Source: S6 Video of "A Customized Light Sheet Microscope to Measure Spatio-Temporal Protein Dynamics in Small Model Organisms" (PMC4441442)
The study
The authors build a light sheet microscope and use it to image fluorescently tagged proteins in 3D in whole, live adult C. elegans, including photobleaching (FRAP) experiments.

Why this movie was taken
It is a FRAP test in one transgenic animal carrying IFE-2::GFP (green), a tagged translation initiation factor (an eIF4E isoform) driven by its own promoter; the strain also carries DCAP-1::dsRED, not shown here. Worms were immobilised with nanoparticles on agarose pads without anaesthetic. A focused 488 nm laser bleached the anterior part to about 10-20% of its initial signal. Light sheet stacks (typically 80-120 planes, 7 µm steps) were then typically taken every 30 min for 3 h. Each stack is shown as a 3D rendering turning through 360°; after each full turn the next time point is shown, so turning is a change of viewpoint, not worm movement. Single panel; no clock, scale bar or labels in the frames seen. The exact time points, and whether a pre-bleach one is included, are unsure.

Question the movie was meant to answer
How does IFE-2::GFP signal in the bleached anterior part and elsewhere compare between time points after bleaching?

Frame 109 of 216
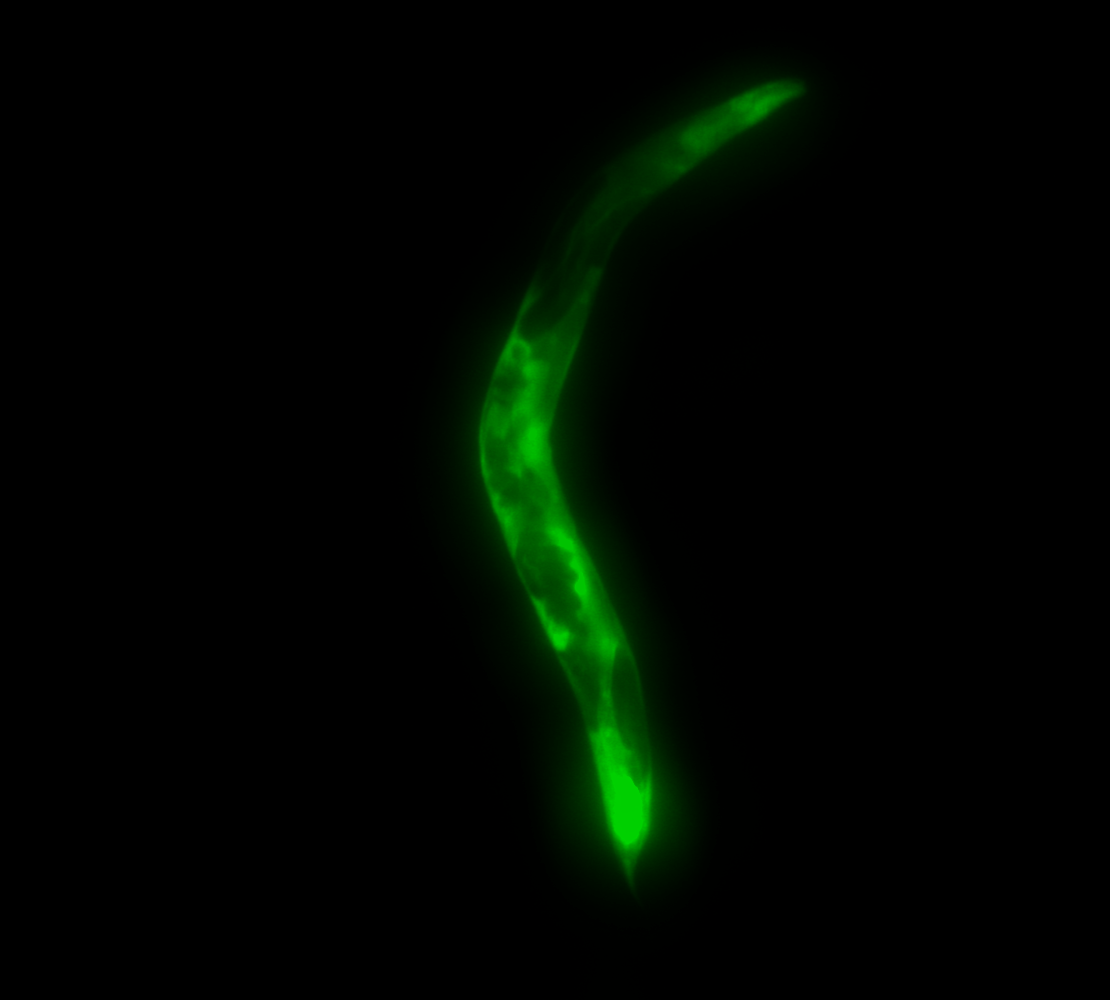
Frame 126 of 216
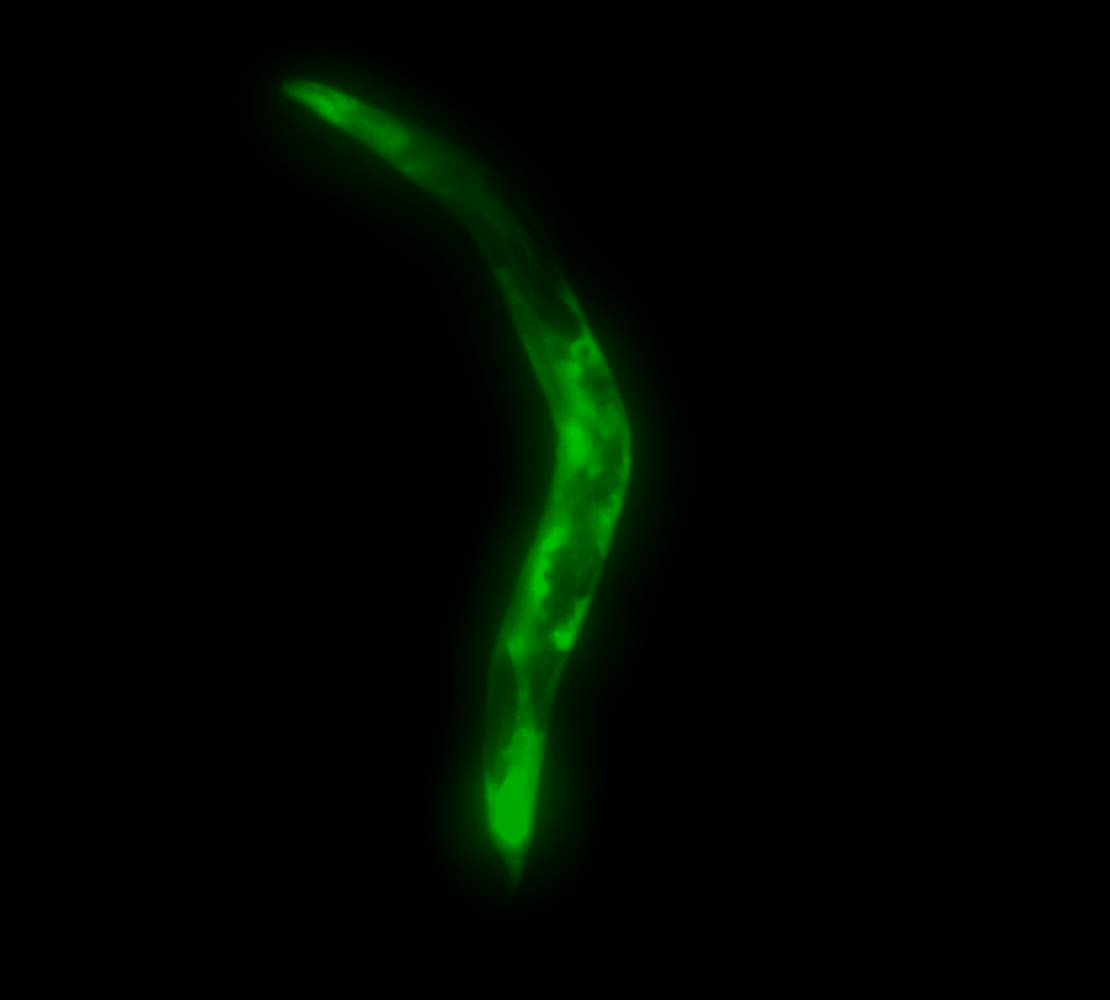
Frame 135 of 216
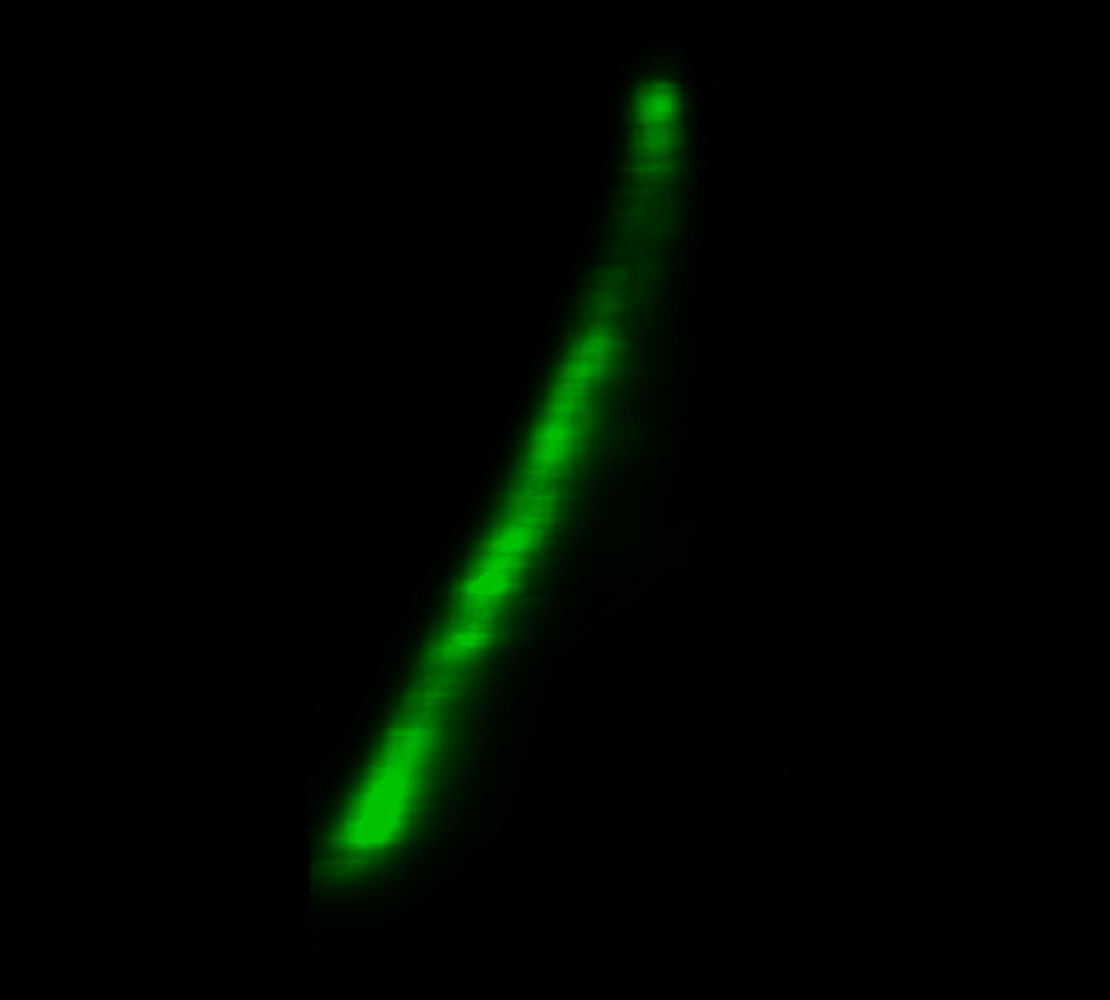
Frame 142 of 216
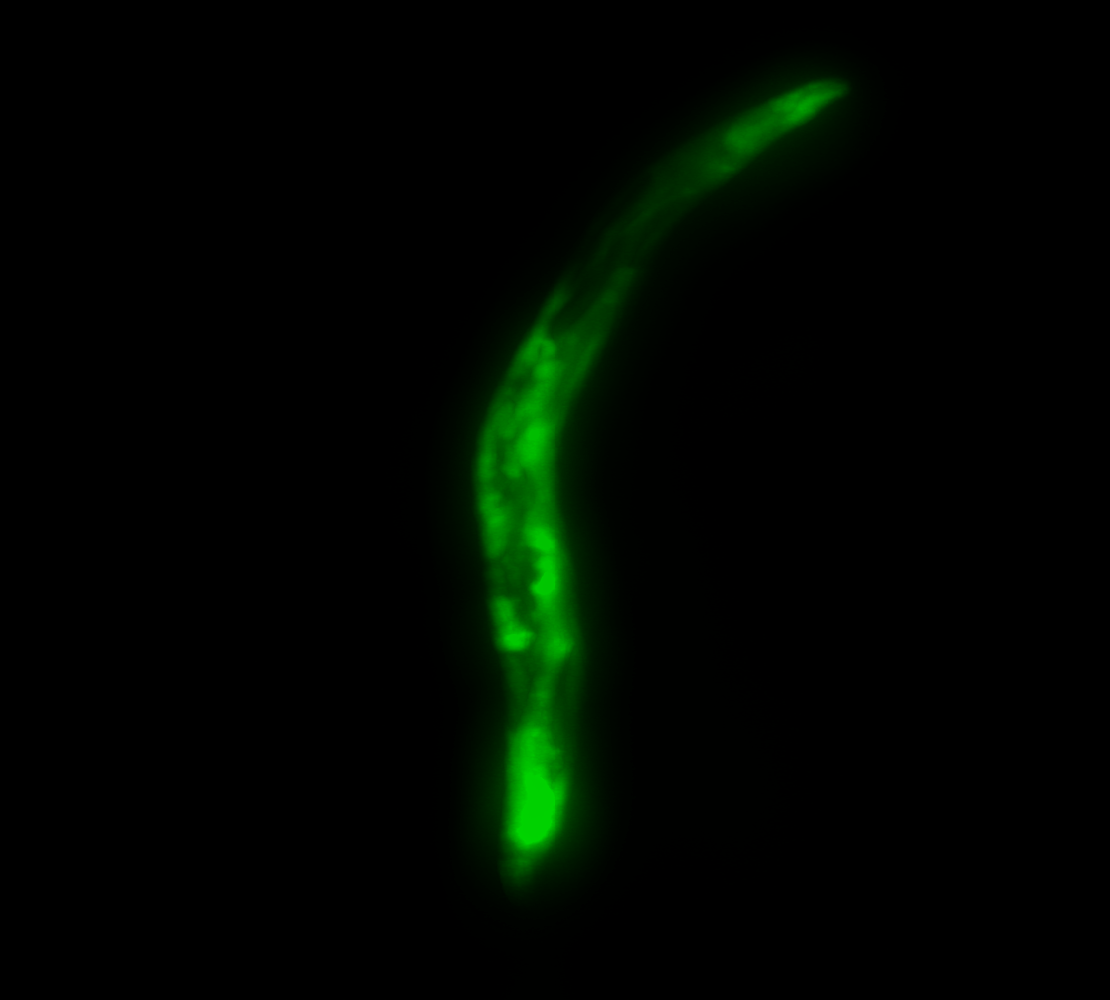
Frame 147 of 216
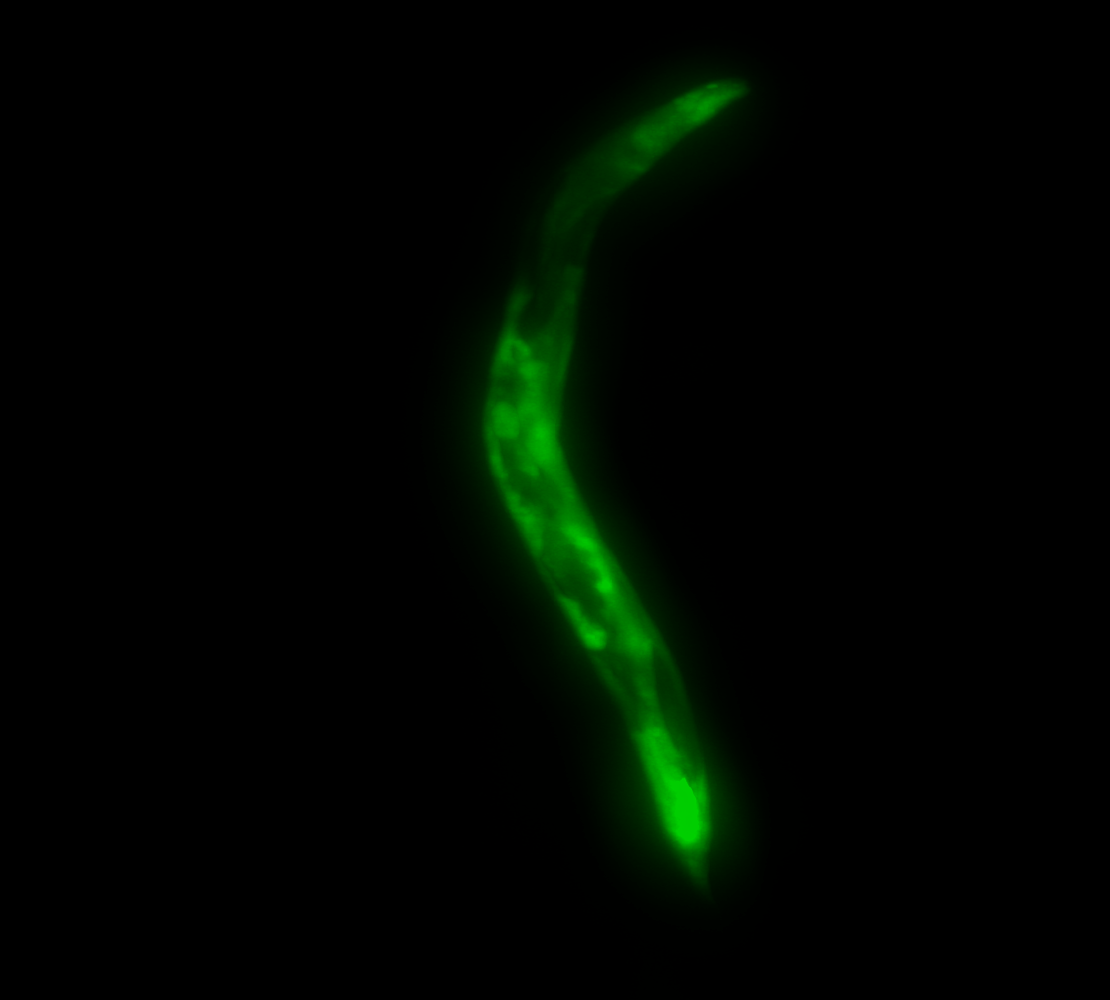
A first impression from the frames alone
One embryo-sized oval brightens in place and saturates in the last stack, and its position fits poorly with normal zygotic activation. Seen: a rounded body becomes distinct in the fourth stack. It brightens again in the fifth while the trunk dims, and is a smooth, saturated oval from both faces in the sixth (compare frames 180 and 185, then 199 and 216). The neighbouring dim compartments do not brighten like this, so a display change cannot explain it. Its size, scaled from a typical adult length, fits an embryo. Established: embryos nearest a spermatheca are normally the youngest, older ones lie nearer the vulva, and somatic transgenes usually switch on after early cleavage. Inference: if the ring is the anterior spermatheca, the only bright body is where the youngest embryo should be. Then either the ring is something else, older embryos are being held and displaced, or the oval is not a normally developing embryo. It could be a dying or permeabilised embryo with autofluorescence, a single somatic cell, or a gut fold. Its fixed place over three stacks might also mean egg movement has stalled in the immobilised worm.

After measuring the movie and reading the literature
One embryo in the womb switches on GFP
In one worm filmed for three hours, an egg-sized oval in the uterus goes from dark to very bright without moving; the authors already mark it as an embryo maturing, and its position near darker neighbours does not show that anything is abnormal.

What could not be tested comes first. These are rendered, partly clipped views of one animal, with no transmitted light, so the embryo's stage, its eggshell and whether it or its neighbours carry the transgene are unseen.

The observation itself is real. The movie is six stacks of 36 views, and Fig 6D has six time points from 0 to 3 h. One oval in the front of the trunk, already present as a dim body, rises 85, 90, 92, 119, 139, 187 in green, the last value clipped. Another registration gave 73, 87, 93 for the first three. It keeps its place and is about the size of an egg, 47 x 33 um by the figure's scale bar (inference). From the fourth to the fifth stack gut and most other sites dim while it brightens, so a display change is not the cause.

It is not as solitary as first written. Of seven other dim sites, six do not brighten like it, but one further back rises 79, 83, 83, 93, 97, 146. In the last stack larger local gains occur elsewhere, probably partly from shape changes. The late site may be another embryo or gut tissue. The oval is also the second body behind the ring, not the first.

Red in the oval follows the whole animal, but relative to its neighbours it rises from 0.80 to 0.96 over the last three stacks. Bleed-through or a little dsRED from the same array would do this; so would some broad-band glow. Green doubles relative to the neighbours, so a dying embryo is less likely but not excluded.

The argument from position is not supported. The ring coincides with DCAP-1 puncta, compatible with the spermatheca. But the transgenes are on an unintegrated array. Not every cell receives or propagates such arrays, and loss in some offspring is established. Arrays are usually silent in the germline, so a carrying embryo should start dark and then light up. A uterus can hold mixed stages. Array loss is a plausible reason for dark neighbours, at about even odds, and is untested here.

The source paper already reports the event: Fig 6B marks this oval at 1, 2 and 3 h, and the text calls it the maturing of an embryo seen by the appearance of fluorescence. Fig 3, Fig 4, Fig 5, S3 Fig and S1 Table add no other such series. No other movie gives an independent repeat.

Verdict: a true observation, n = 1 oval in one animal, already in the source paper, with an ordinary explanation.

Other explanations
1) Dying or permeabilised embryo with autofluorescence, about 7%: for, fast rise to clipping, smooth look, and a small relative rise in red (oval/neighbours 0.80 to 0.96); against, the red rise is about 20% relative while green doubles relative to neighbours, and the rise is graded. Green-only glow is not excluded. 2) Premature activation or abnormal embryo near the spermatheca, about 5%: for, it lies close to the ring, which coincides with DCAP-1 puncta; against, a dark body lies between, a second site further back also rises late, and stage is unseen. 3) Gut fold or single somatic cell, about 2%: against, closed egg-sized oval separate from gut, already a dim body earlier. 4) Display scaling or bleaching recovery alone, about 1%: against, 6 of 7 other sites do not follow and gut falls from stack 4 to 5; a mild lift in stack 6 is real. 5) Bright object moving in: under 1%, fixed place and intermediate brightness.

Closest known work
PMC4441442 (source, opened): same oval, same animal, described as an embryo maturing. Left as new: nothing in the main event; only the measured time course, the neighbour comparison and a possible second late riser. PMC7282524 (opened, passages): not every cell receives or propagates a rol-6-marked array; different transgene. PMC7725773 (opened, passages): arrays are usually silenced in the germline; no such time series. PMC10987095 (opened, passages): retained eggs hold embryos of different stages and retention prolongs in-utero development; no reporter onset. PMC4571089 (not opened, abstract only): a different isoform, IFE-3.

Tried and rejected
Display rescaling (gut and 7 other dim sites). Movement of a bright object into place. Spliced or repeated frames (none found). My first statement that red is flat in the oval was wrong: red varies with the whole animal and rises slightly relative to neighbours in the last stack. My first statement that neighbours stay dark was too wide: 1 of 7 sites rises late. Independent repeats in S3, S4, S5 (no usable series). Literature searches found nothing nearer than the source paper.

